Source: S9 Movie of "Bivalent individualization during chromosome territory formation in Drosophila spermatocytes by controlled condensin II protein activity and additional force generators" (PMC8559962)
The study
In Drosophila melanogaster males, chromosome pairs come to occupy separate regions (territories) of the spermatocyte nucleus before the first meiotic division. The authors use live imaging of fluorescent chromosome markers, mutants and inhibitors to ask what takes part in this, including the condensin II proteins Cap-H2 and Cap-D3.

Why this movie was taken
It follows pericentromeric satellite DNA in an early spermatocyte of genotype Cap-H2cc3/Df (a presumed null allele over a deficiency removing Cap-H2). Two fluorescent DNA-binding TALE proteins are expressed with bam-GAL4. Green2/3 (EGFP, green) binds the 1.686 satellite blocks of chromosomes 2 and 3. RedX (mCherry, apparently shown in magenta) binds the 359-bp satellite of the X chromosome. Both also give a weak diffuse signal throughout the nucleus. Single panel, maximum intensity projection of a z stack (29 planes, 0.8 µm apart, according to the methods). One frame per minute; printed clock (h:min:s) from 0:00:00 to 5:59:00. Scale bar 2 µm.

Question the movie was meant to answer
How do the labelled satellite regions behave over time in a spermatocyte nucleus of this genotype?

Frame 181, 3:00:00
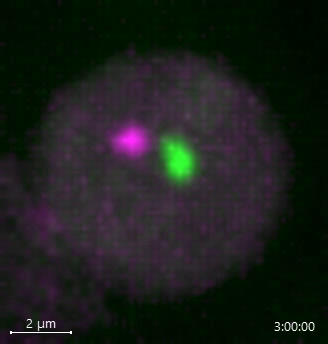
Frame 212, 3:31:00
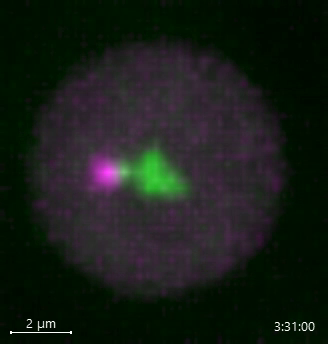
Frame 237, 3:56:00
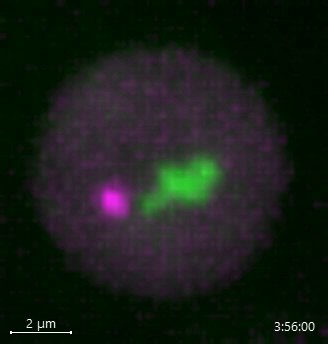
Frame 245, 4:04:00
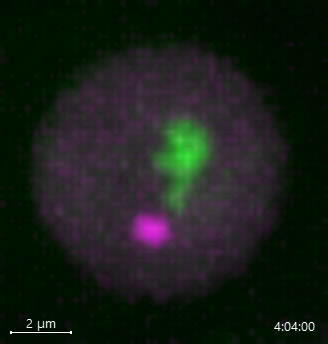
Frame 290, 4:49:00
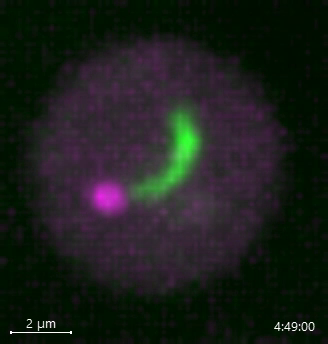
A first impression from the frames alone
The autosomal cluster loosens after a long overlap with the X, and the lasting arm then forms on its X-facing side. Seen: the cluster is compact for about three hours. X and cluster overlap or touch in projection from about 3:06 to 3:26. The cluster starts to loosen at 3:13, and a small focus lies beside the X at 3:31. The dim arm then faces the X at 3:45, 3:56, 4:04, 4:16, 4:26 and 4:47, although the X's bearing changes by about 50° and back. The tip is almost at the X from 4:26 to 4:47, and later a narrow unlabelled gap of about 0.7 µm persists. Inference: unlabelled heterochromatin may link X and autosomal blocks, so that residual force draws out an arm at the attachment point. This would be a chromocenter link that yields without resolving. Against it: the first tail at 3:13 points away from the X, the cluster's tapered end also faces away at 2:33-2:44, and rotation as one unit keeps an arm facing the X without any tether.

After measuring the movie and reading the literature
Stretching chromosome cluster keeps facing the X chromosome
In two of two mutant fly sperm-precursor nuclei filmed, but not in the one control, the joined DNA of two chromosomes points one side at the X chromosome for hours at a time, though in both mutants this alignment is absent at other times and a physical link has not been tested.

The tests that would decide a link to the X cannot be run on these files: 3D tip-to-X vectors, a marker for the gap, and a count over many null nuclei. What follows concerns projected direction in three nuclei.

In early fly spermatocytes the satellite blocks of chromosomes 2 and 3 lie together and are normally pulled apart. Without Cap-H2 the joint block stretches instead. Here it is compact for three hours, then from about frame 193 loosens into a two-ended arc. From frame 212 the end first nearest the X stays within 45° of the X direction in 97% of distinct frames.

On re-checking, this is not confined to one nucleus. In hypomorph S10 the still compact cluster tapers toward the X in 102 of 118 usable frames over the first four hours. The taper follows the X rather than the nuclear centre or a fixed image direction, at three thresholds, and is visible by eye. In control S8 it is toward the X in only 6 of 42 frames before splitting. So 2 of 2 mutant nuclei, and 0 of 1 control, have a long X-facing phase.

Much speaks against a simple tether. S10 loses the alignment when it stretches, and this movie shows the opposite alignment in frames 101-186. Each long phase may be one event, since the nucleus seems to turn largely as a unit. Tip-X distance varies more than far end-X distance, and arm length does not follow X-cluster distance. Co-motion beyond turning is inconclusive and the far arm grows equally. The first tail did not point to the X.

The overlap at 3:06-3:26 may be depth stacking: the upper X-cluster distance in projection hardly changes and is close to Fig 7B. Chance alone gives such a long overlap in only 3-22% of simulated tracks, depending on step size. Earlier contacts had no sequel, but the facing did differ before and after this one. Whether contact matters is open.

The paper reports the stretching and the shorter X spacing, and Fig 7E appears to show this nucleus with its X-facing lobe; the direction is not discussed in what I read. Fig 7D and 7F stills show no constant X-facing dot. Persistent non-homologous links in Cap-H2 mutants, including Y to autosome, are known.

What remains new is an X-facing bias in mutant chromocenters, on two mutant nuclei against one control. Unit turning with fixed positions is my leading account (about 65%); a residual X-autosome link is about 25%.

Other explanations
1. Tether of unlabelled heterochromatin from X to the autosomal cluster (about 25%). For: X-facing phases in 2 of 2 mutants, 0 of 1 control; near-touching tip; persistent non-homologous links known in these mutants. Against: tip-X distance varies more (SD 0.33 µm) than far end-X (0.21) and near-arm length does not follow X-cluster distance (r about 0.03); S10 loses facing when stretching. Critical tests not possible here: 3D vectors, marker for the gap, laser cut.
2. The overlap itself triggers loosening (under 10%). For: facing differs before and after it, and so long an overlap is fairly unlikely by chance. Against: earlier contacts without sequel; an end-on view could hide an arm already formed.
3. Geometry of an off-centre cluster: in main after 212 X and nuclear centre directions nearly coincide (cosine 0.90), so these cannot be cleanly separated there. In S10 they can, and the X direction wins.
4. Imaging artefact (under 5%): bleed-through is small in the green channel at X (2.9-8.1 grey levels in the mutants); saturation is early and absent from the arc phase.

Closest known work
PMC8559962 (source, opened): nearest; same nucleus, same stretching, closer X spacing. Left as new: the measured direction of the taper or arm relative to X.
PMC2562520 (opened, passages): Cap-H2 mutants keep heterologous links, including a Y-to-autosome DNA bridge at anaphase I; fixed, later stage, different chromosome.
PMC9359577 (opened, passages): residual chromocenter forces; no X-facing arm in passages read.
PMC5957525 (opened, passages): satellite threads suggested to join heterologous chromosomes; other cell types.
PMC6382350 (search result only, not opened): D1-Prod network joining satellites.

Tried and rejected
My first report said the pattern did not repeat (0 of 2). That used only the late S10 window; over all skewed elongated S10 frames the same measure gave 30 toward, 8 side, 11 away, so that statement is withdrawn. My first overlap simulation (22%) used a median projected step of 0.26 µm against 0.38-0.44 measured before the overlap and 0.30 during it; the range is now 3% (step 0.43) to 22% (0.26).
Main 1-100: weak X-facing (19 of 30, mean 0.43, interval 0.01 to 0.94), with a fixed image direction also present, so not relied on. Main 101-186 is opposite (mean -0.34).
Tip-X co-motion beyond turning: inconclusive. Arm length against X-cluster distance: no coupling. Bridge in the gap: only the two spots' fall-off; uninformative for unlabelled DNA. Not runnable: 3D distance, many-nucleus count.

